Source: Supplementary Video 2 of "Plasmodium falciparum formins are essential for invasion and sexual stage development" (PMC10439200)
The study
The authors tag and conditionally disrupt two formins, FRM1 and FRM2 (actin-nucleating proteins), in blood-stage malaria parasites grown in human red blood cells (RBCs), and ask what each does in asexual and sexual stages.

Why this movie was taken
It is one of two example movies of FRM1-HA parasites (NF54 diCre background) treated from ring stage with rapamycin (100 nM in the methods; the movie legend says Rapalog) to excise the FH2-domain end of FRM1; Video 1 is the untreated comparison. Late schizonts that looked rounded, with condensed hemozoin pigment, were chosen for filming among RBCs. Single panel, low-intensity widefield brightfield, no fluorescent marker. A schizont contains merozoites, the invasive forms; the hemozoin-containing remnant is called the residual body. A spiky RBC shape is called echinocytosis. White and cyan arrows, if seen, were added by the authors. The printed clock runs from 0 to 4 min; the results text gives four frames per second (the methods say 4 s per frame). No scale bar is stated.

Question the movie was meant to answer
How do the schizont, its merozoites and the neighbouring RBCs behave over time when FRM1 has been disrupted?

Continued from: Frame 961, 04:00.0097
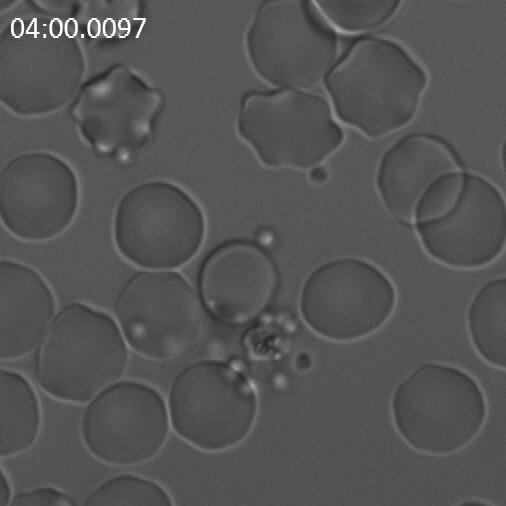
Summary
A mature *P. falciparum* schizont must rupture its host cell and disperse its merozoites, which then attach to, deform and enter new red cells. Here the merozoites stay packed around the hemozoin until about 11.5 s and burst out by 12 s, so egress occurs. Dispersal is only partial. A few merozoites wander through the medium, while many circle the residual body, apparently on slack tethers. The group shifts together around 01:58 and slowly loses members, but several remain nearby at 04:00.

The wanderers repeatedly touch red cells. On the oval neighbouring RBC, they move over the surface and come off again at about 00:55, 01:35 and 03:27. From about 01:35, one merozoite stays at the angular RBC's edge to the end, probably the same individual throughout, wobbling by no more than about a body width. Another settles beside a spike of a crenated cell only from about 03:53. The oval RBC's flank flattens briefly at 01:32, and its side flattens where it meets the group at about 03:00, but both recover. No target shows a lasting dent, visible entry or new echinocytosis. Flow, rolling and thermal jostling could explain nearly all the movement, so gliding is unproven.

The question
The movie answers partly. After FRM1-disrupting treatment, this schizont egresses, its merozoites separate incompletely and they attach both weakly and durably, yet none visibly enters an RBC. The 01:00 and 01:32 frames show surface contacts and retention, 01:58 the lingering ring, and 04:00 a merozoite still outside the angular RBC. This fits a block between attachment and deformation. The untreated companion movie looks different: RBCs are visibly distorted within about 10 s of release, one stands on edge at about 27 s, the authors mark several entries, some RBCs crenate, and the hemozoin lies almost bare by about two minutes. A second treated movie keeps a merozoite cluster together to six minutes. The contrast supports a role for FRM1. But these are single schizonts, RBC crowding differs, brightfield cannot always resolve depth, and FRM1 loss is not visible.

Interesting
First, the defect resembles loss of actin itself. Merozoites lacking actin-1 egress normally, often stay connected to the residual food vacuole, and make sustained contacts with almost no RBC deformation (PMC5557482). FRM1 might therefore supply actin for separation as well as invasion. Confidence is moderate; filament labelling in FRM1-disrupted schizonts would test it.

Second, the long-attached merozoite produced no visible dent in about 145 s, whereas deformation normally begins within seconds of contact (PMC4344246). It may be held by surface adhesins without engaging its motor, or have its apex facing the wrong way. Myosin A-deficient merozoites can attach without deforming an RBC yet still make it echinocytic (PMC7644091), so the absence of new spikes here hints at arrest before rhoptry discharge. I am fairly sure of the persistent contact, less of this cause. Calcium imaging and apical and junction markers would help.

Third, retained merozoites shifted as a group yet moved individually by about a body width, suggesting elastic tethers of membrane or residual cytoplasm. Confidence is moderate for retention, lower for tethers. Membrane dye or electron microscopy could reveal connections; gentle flow could test their strength.

